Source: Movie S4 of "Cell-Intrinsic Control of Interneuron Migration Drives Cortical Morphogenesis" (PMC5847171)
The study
The authors delete CCP1 (Agtpbp1), an enzyme that removes glutamates from proteins, in newborn mouse cortical interneurons using Dlx5-6 Cre-GFP, and study how the cells migrate.

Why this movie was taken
It tests a drug on CCP1 conditional knockout cells. Explants of embryonic day 13.5 medial ganglionic eminence were cultured on a feeder layer of unlabelled cortical cells of the same age; GFP-expressing interneurons (green) move out of the explant. GFP labels the interneurons; there is no separate nuclear or cytoskeletal marker. Cultures received DMSO (vehicle) or 10 µM ML7, a selective inhibitor of myosin light chain kinase (MLCK), 5 h before recording. Two different fields appear one after the other, apparently DMSO first and then ML7 (order taken from the caption; check any title cards). Confocal z-stacks of about 16-18 planes, every 5 min according to the methods; each recording lasts 5 h. No clock or scale bar is visible in the frames seen.

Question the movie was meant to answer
Does inhibiting MLCK change how the cell bodies of CCP1-deficient interneurons move over time, and if so, how?

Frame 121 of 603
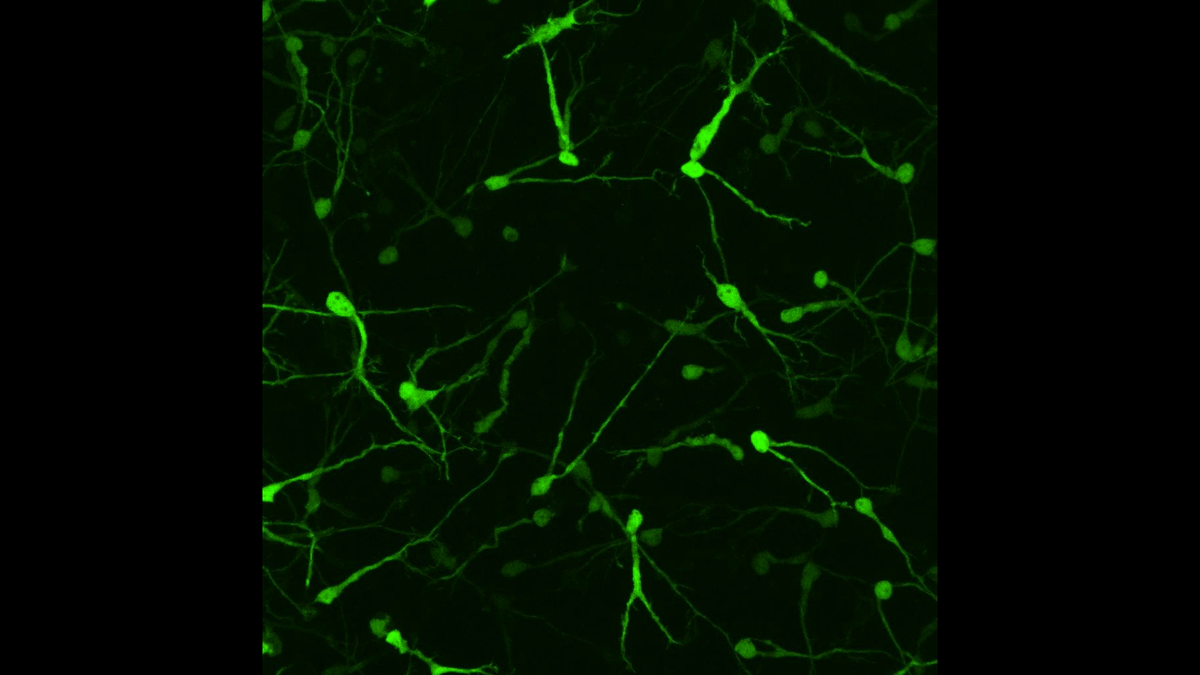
These are cortical interneurons born in the medial ganglionic eminence, caught mid-migration on unlabelled cortical cells, and GFP fills them so that both cell bodies and processes show. Such a neuron normally explores with a branched leading process, then moves its soma in steps. A swelling holding the centrosome and Golgi advances ahead of the nucleus, microtubule-based forces pull the nucleus forward, and actomyosin contraction, largely at the rear, squeezes it along. MLCK drives that contraction by phosphorylating myosin light chain. These cells lack CCP1, so proteins it normally trims may keep extra glutamates. MLCK or its regulation could be affected, and ML7 asks whether MLCK activity shapes how their somata move.

This field is the DMSO control: the opening card names CCP1-deficient cells in DMSO. The interneurons are dispersed and polarised in many directions: compact somata carry one or two long leading processes, several forked, with fine filopodia-like protrusions at tips and branch points. Losing CCP1 has therefore not abolished polarity or branching. One cell toward the right has a bulge in its process just ahead of the soma, possibly a pre-nuclear swelling, while most somata look rounded, as expected between steps. A single frame cannot show which are moving, or whether they pause.

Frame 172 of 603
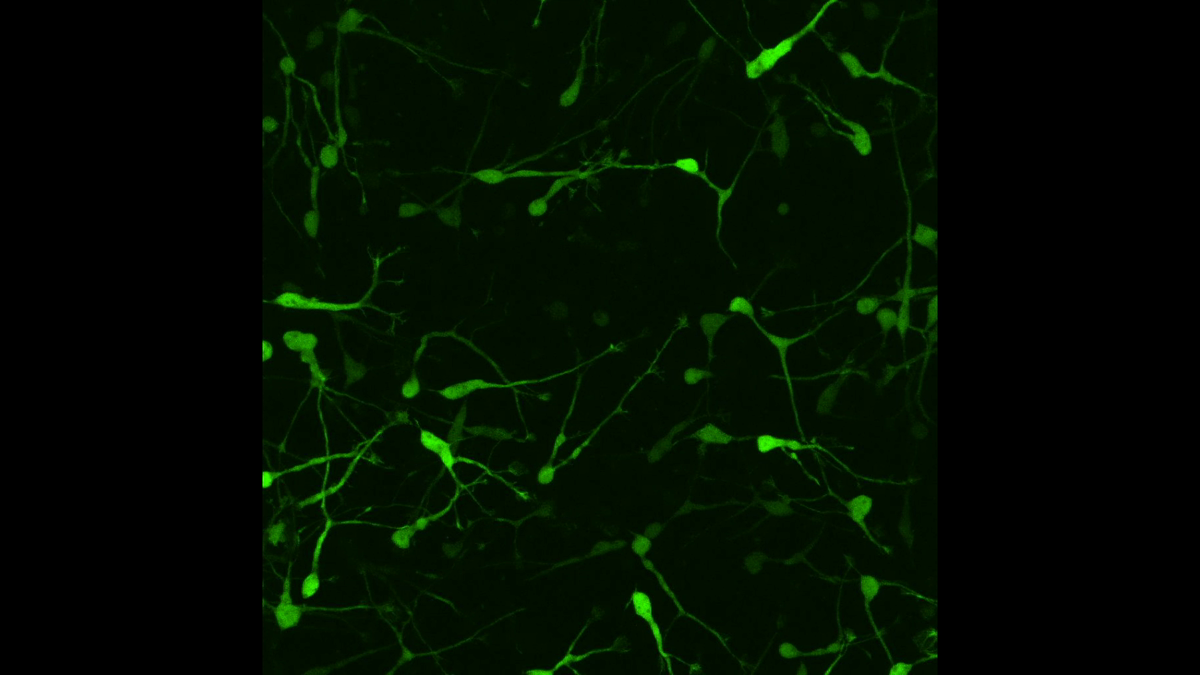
The interneurons move their somata in steps, on individual schedules. The clearest is the bright cell at left, which slides along its leading process, slows as its soma rounds, and then, while the soma holds almost still, sends a thickening into the process ahead. The soma next elongates and travels quickly into that stretch, ending near a branch point. This fits forward movement of the swelling followed by nuclear translocation, with actomyosin probably helping to push from behind, although GFP shows neither the nucleus nor myosin directly.

The cell with a forked process near the lower centre also waits, then stretches and advances toward its fork. A neighbour with two long processes barely moves its soma while its tips keep remodelling, so exploration continues without translocation. Two touching somata separate as one elongates along its process and the other stays rounded. In this DMSO field, CCP1-deficient cells therefore still alternate pauses and advances; whether that rhythm is abnormal needs a wild-type comparison.

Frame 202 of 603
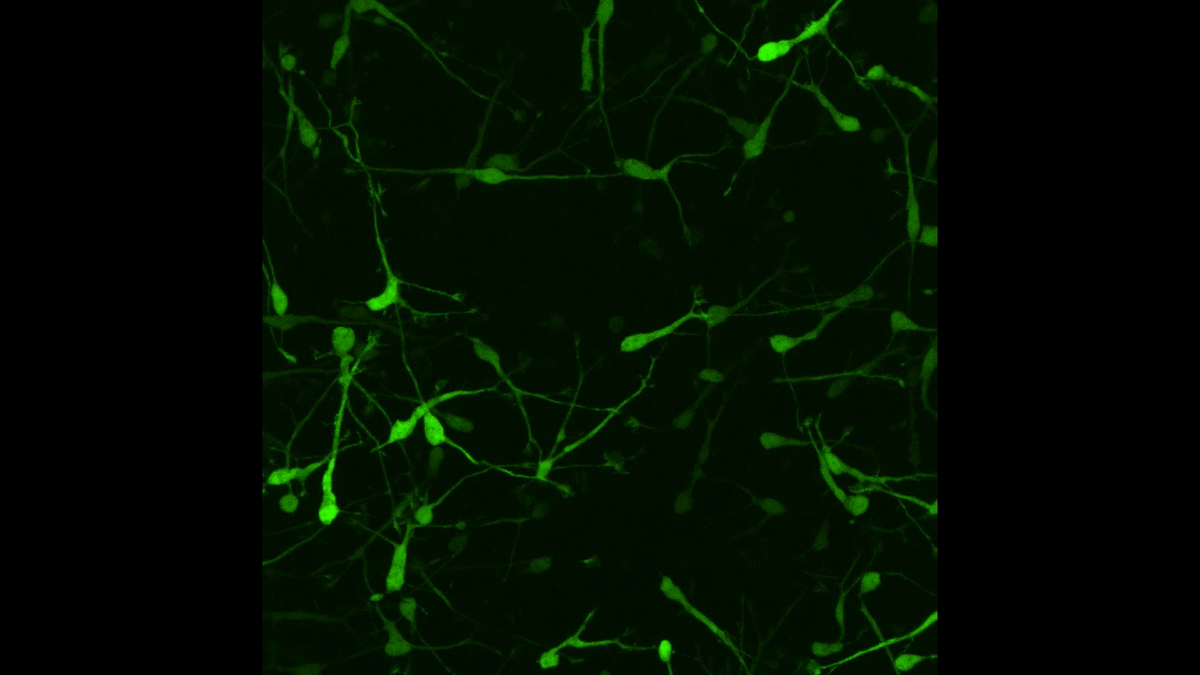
The interneurons now pair soma advance with a choice between leading branches. The bright cell at left rounds up its soma at the fork while one branch lengthens into a long process and shorter ones persist beside it. Above centre, another soma reaches a fork and appears to continue into one arm as the other withdraws. Keeping one branch and retracting its rival probably sets the cell's new direction, much as in other migrating interneurons.

A third soma follows its own arched process around the bend, so the leading process guides the path. Its neighbour travels far along a nearly straight process, drawing its rear into a taper. The cell at lower left stretches, advances, then rounds again, repeating the earlier step. Meanwhile, a soma with long processes near the centre hardly moves. Thus in this DMSO field, CCP1-deficient cells combine long runs with pauses; GFP alone cannot assign the forces to actomyosin.

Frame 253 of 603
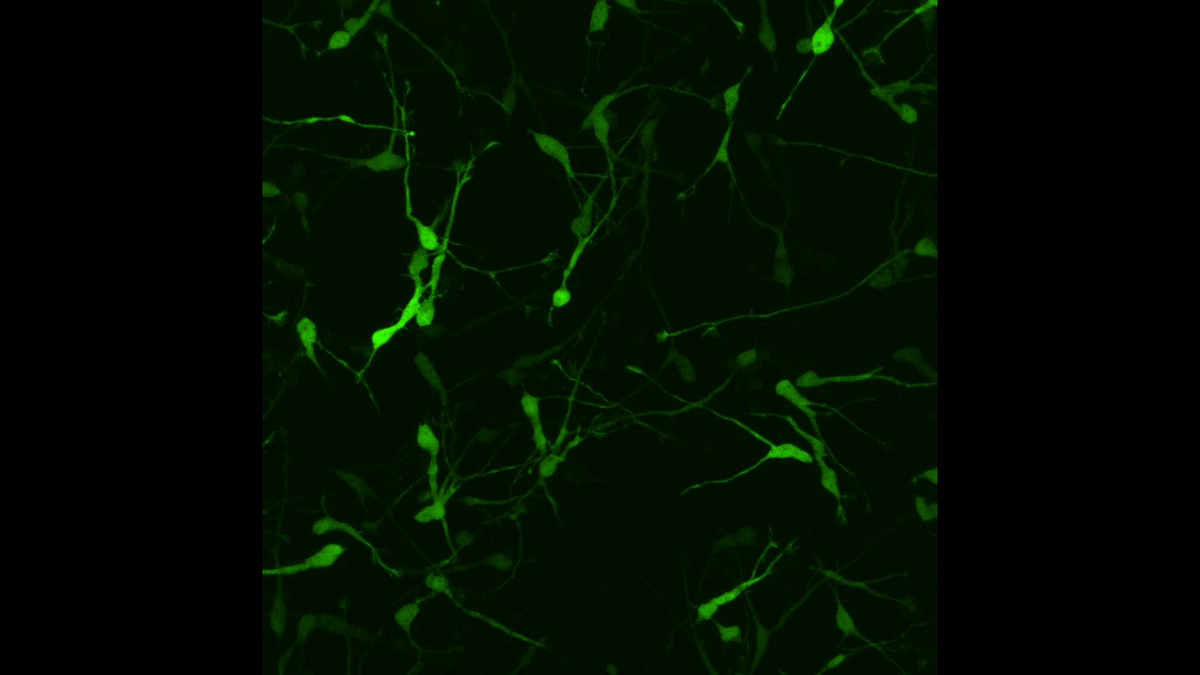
The interneurons keep moving in steps, and at least one now reverses its polarity. That cell, one of the touching pair left of centre, had its thicker process pointing down; the process thins into a trailing fibre while one on the opposite side takes over, and the soma then moves back that way. Its centrosome and Golgi probably shifted to the new front, but GFP cannot show this.

Its partner makes a long run along its forked process into the upper arm, then slows. The brightest lower-left cell repeats its cycle: it advances, rounds, stretches quickly with a pointed rear, then rounds again. The tapering fits a rear being squeezed and detached, though forward pulling could draw it out too. The cell paused at the fork creeps along its upper process while keeping a side branch, so advance does not require losing the rival branch first. Below, a soma with a crown of processes stays put, so pausing remains individual in this DMSO field.

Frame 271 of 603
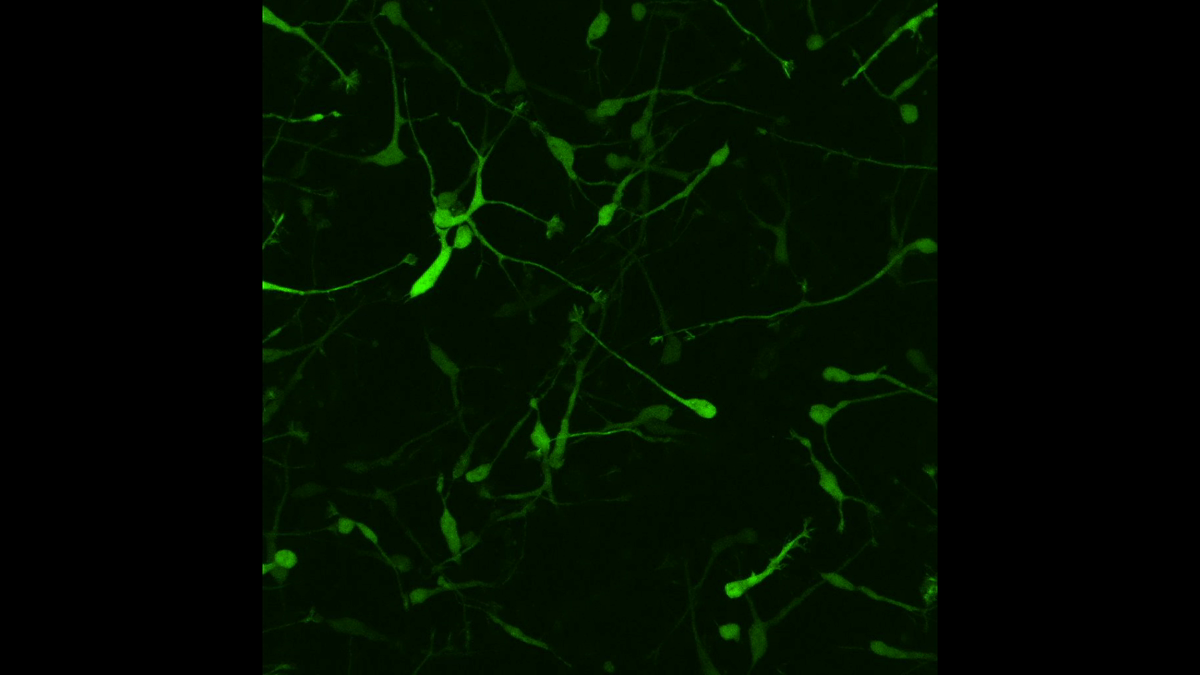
One interneuron right of centre resolves its fork before moving. Its soma rounds and stays put while the lower of its two leading processes thins and retracts. A small swelling then appears in the surviving process just ahead of the soma, and the soma stretches, moves quickly into it and rounds again. The process keeps its splayed tip. This is the clearest sequence so far of branch selection, swelling and translocation. The swelling probably carries the centrosome and Golgi, and myosin contraction may help move the soma, though GFP shows neither. Here the rival branch is lost first, unlike the cell that kept its side branch while creeping forward.

Above centre, a waiting round soma elongates, jumps up its process and rounds, while a neighbour slides more gradually toward the swelling ahead of it. The brightest cell at left draws its soma toward the crowded branch point as its tail shortens. Step-and-pause movement thus persists in this DMSO field.

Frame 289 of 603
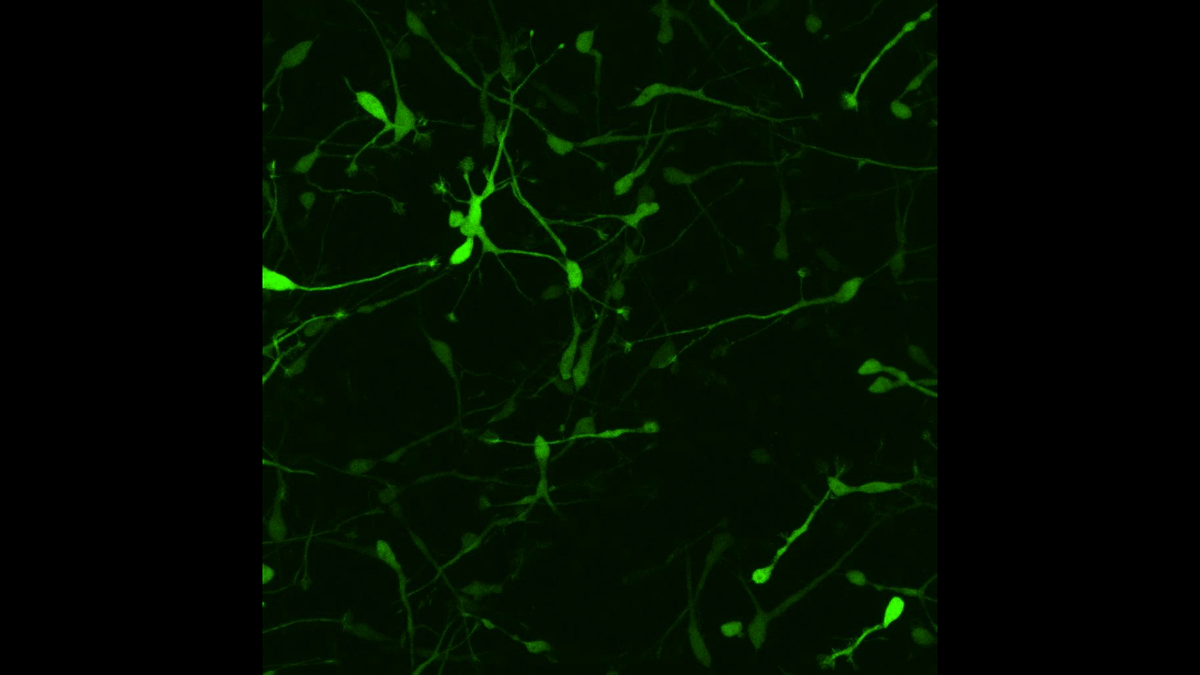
The interneurons couple leading-process growth to soma advance. The clearest is the cell near the centre with a long, straight process: its tip keeps growing toward the crowded bright cell while its soma advances, slows to roughly half a soma width in 5 min, then stretches into a tapered spindle and runs on, rounding again beside that cell's branch. Extension while the soma slows suggests that tip growth, probably driven by actin and microtubules, can proceed independently of nuclear translocation. To the right, a soma waits, then slides along its gently curved process as the tip creeps forward.

The brightest cell's rear soma shortens and draws toward the branch point, while the base of its upper process thickens and short, splay-tipped branches appear around it. This may be cytoplasm or the nucleus moving in, but overlapping somata make ownership uncertain. A newcomer at upper left advances up to a neighbouring soma as its leading process breaks into short branches. The step-and-pause pattern continues in this DMSO field.

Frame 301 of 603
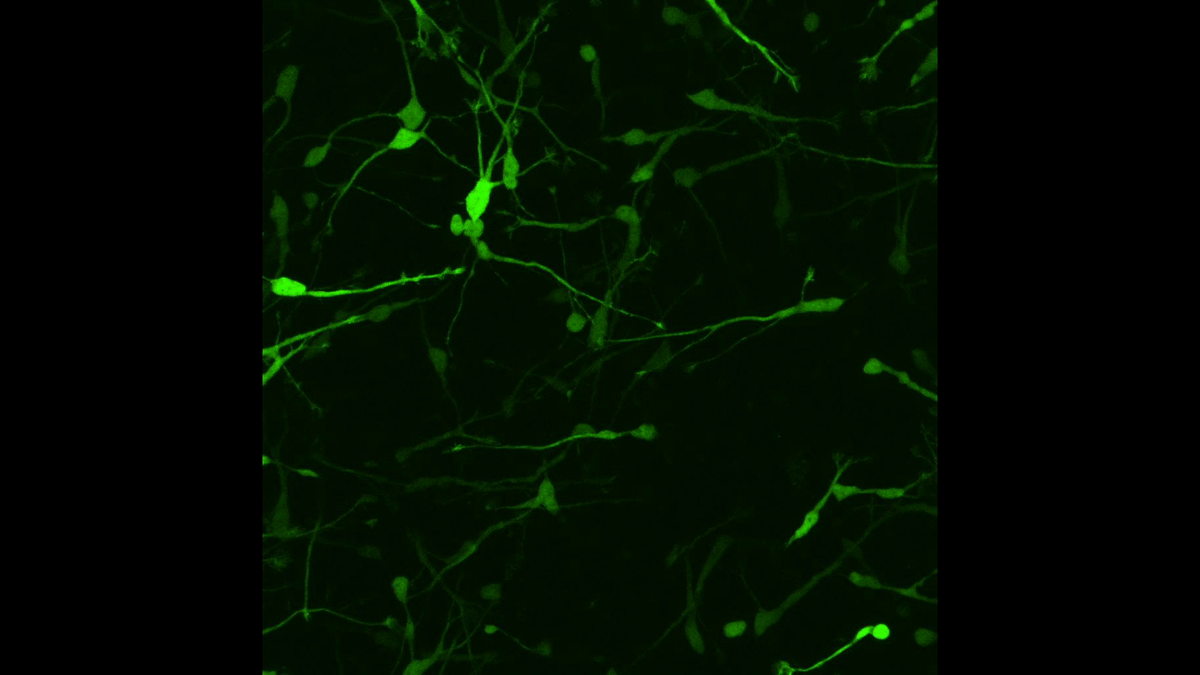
The brightest interneuron completes a two-stage translocation, settling the earlier uncertainty over ownership. Its rear soma first waits, joined by a narrow neck to the swelling at the base of the upper process. The soma then elongates past dimmer neighbours, merges with the swelling and gathers into a compact body with a tapered rear. The nucleus has probably joined a swelling that advanced first, with microtubule pulling and rear actomyosin contraction both plausible. The neighbours stay behind, and the process running to the right now clearly belongs to a dimmer cell.

At lower right, another soma waits, then stretches into a spindle with a pointed rear and advances. The bright cell below it rounds and holds behind a distinct swelling, so swelling and soma can remain separated before a step. At upper left, a soma reaches its fork and loses its tail while both arms lengthen, so branch selection can follow arrival. Stepwise movement therefore persists in this DMSO field.

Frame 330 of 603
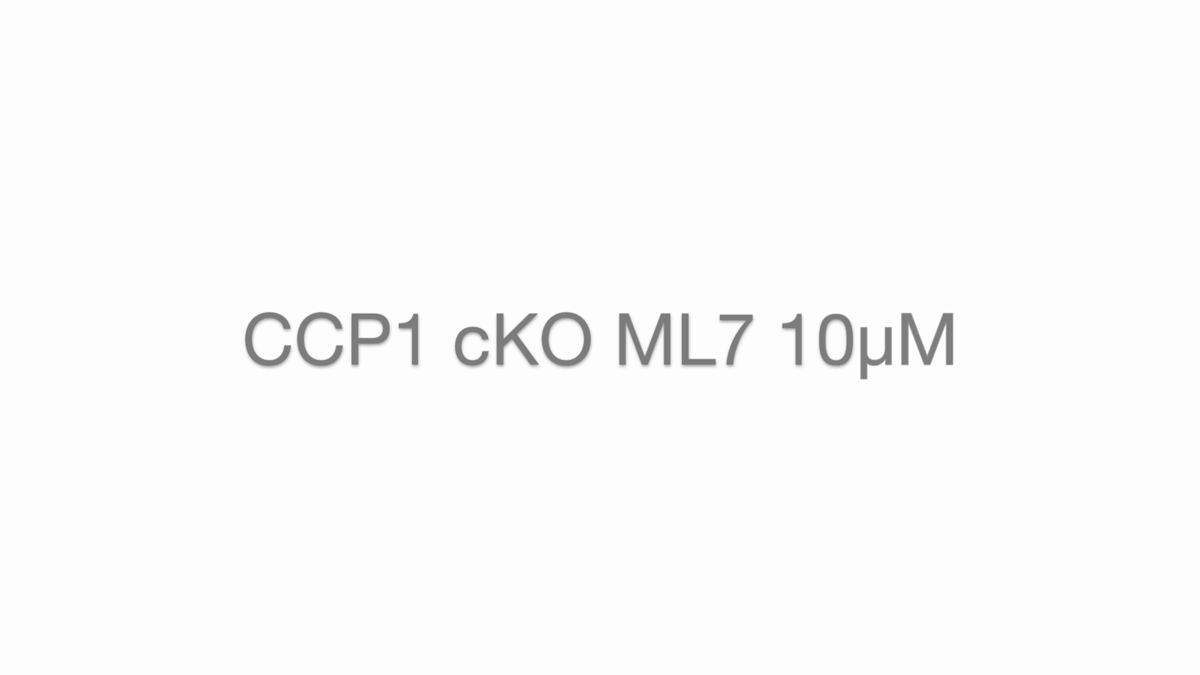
No cells are visible here: the card announces CCP1-deficient interneurons in 10 µM ML7, closing the DMSO control field. Those control cells kept advancing and pausing, each on its own schedule, up to the last view of them.

The next cells will be a different population, exposed to ML7 for 5 h before recording, so the movie will show an established response rather than its onset. With MLCK inhibited, less myosin light chain should be phosphorylated and actomyosin contraction should weaken. If contraction mainly powers soma advance, steps may become shorter, slower or rarer. If losing CCP1 leaves MLCK too active, ML7 could instead restore more normal pausing. Process growth and branching may persist if they depend less on MLCK. ML7 also bathes the feeder cells, so an altered substrate could contribute.

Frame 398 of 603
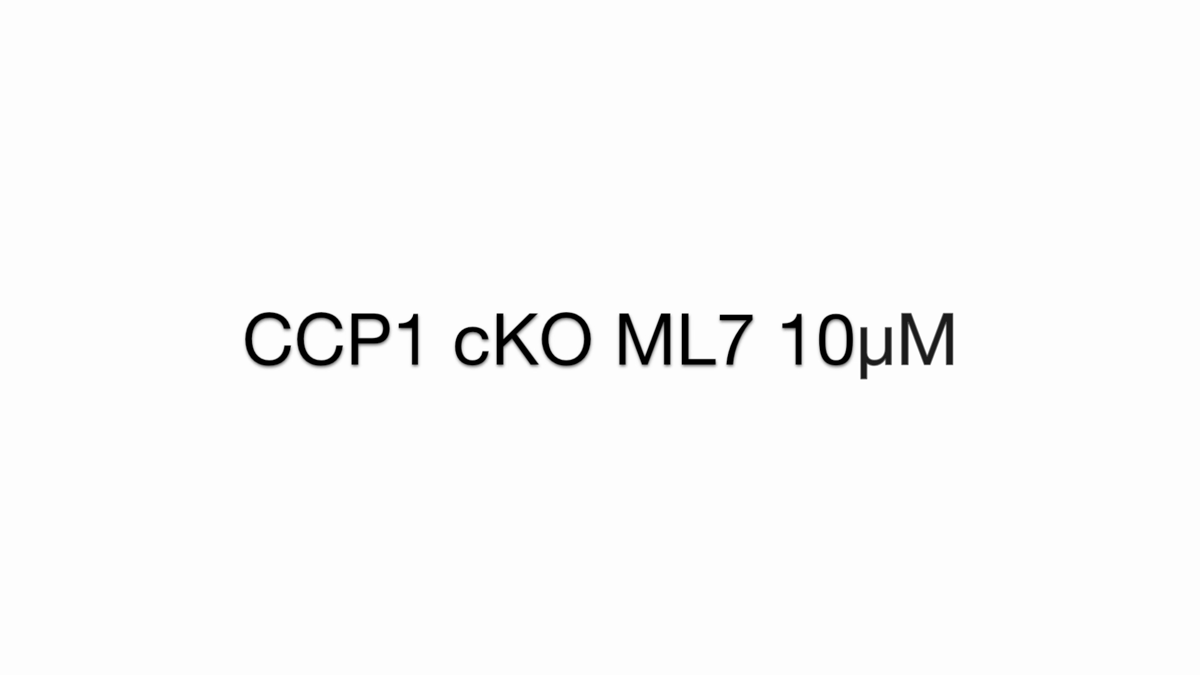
No interneurons are in view yet: the card naming CCP1-deficient cells in 10 µM ML7 stays up, so this interval adds no evidence about their movement and the expectations in the last note remain untested.

When the treated cells appear, the useful comparison is with the control rhythm, in which a soma rounded and waited, a swelling often formed ahead of it, and the soma then stretched with a tapered rear and advanced quickly. If MLCK mainly drives the rear squeeze, swellings might still advance while somata lag or move more smoothly. If excess MLCK activity shortens pauses in these mutants, the somata should instead wait longer between steps. Because the two fields hold different cells, and no wild-type field is shown, only a difference shared by many cells would point to the drug, and the movie alone could not call it a rescue.

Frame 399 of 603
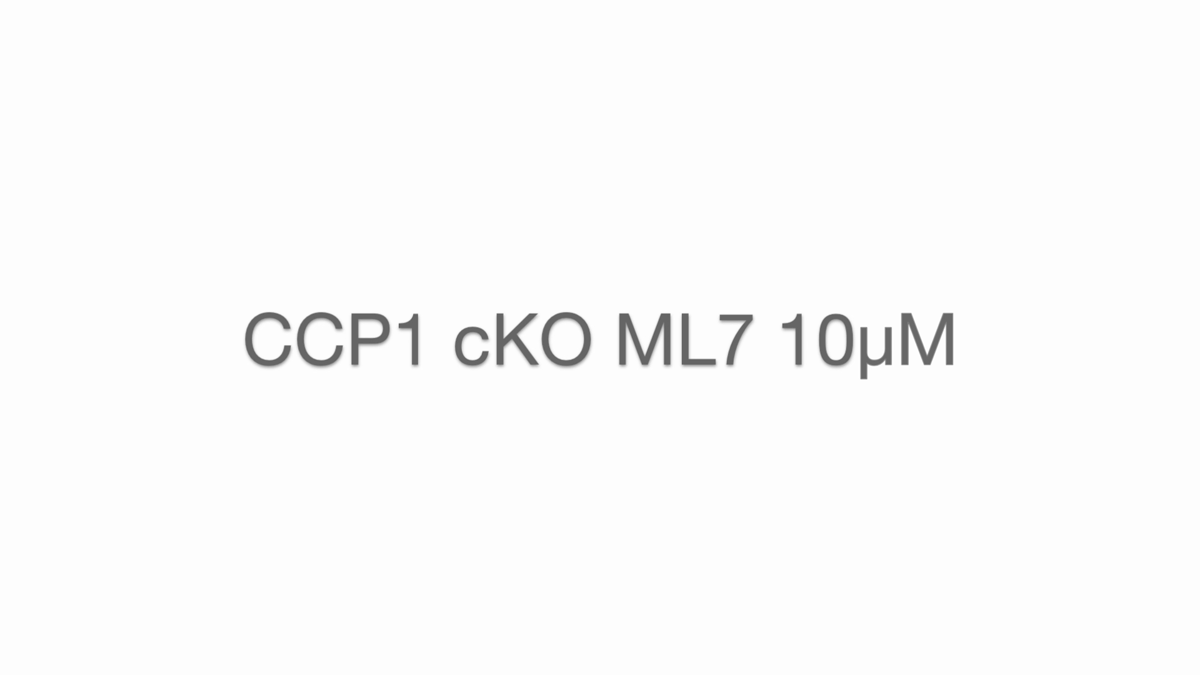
No interneurons have appeared yet; only the card for CCP1-deficient cells in 10 µM ML7 begins to fade, so this interval says nothing about how MLCK inhibition affects soma movement. The control-versus-drug comparison still rests entirely on the cells to come.

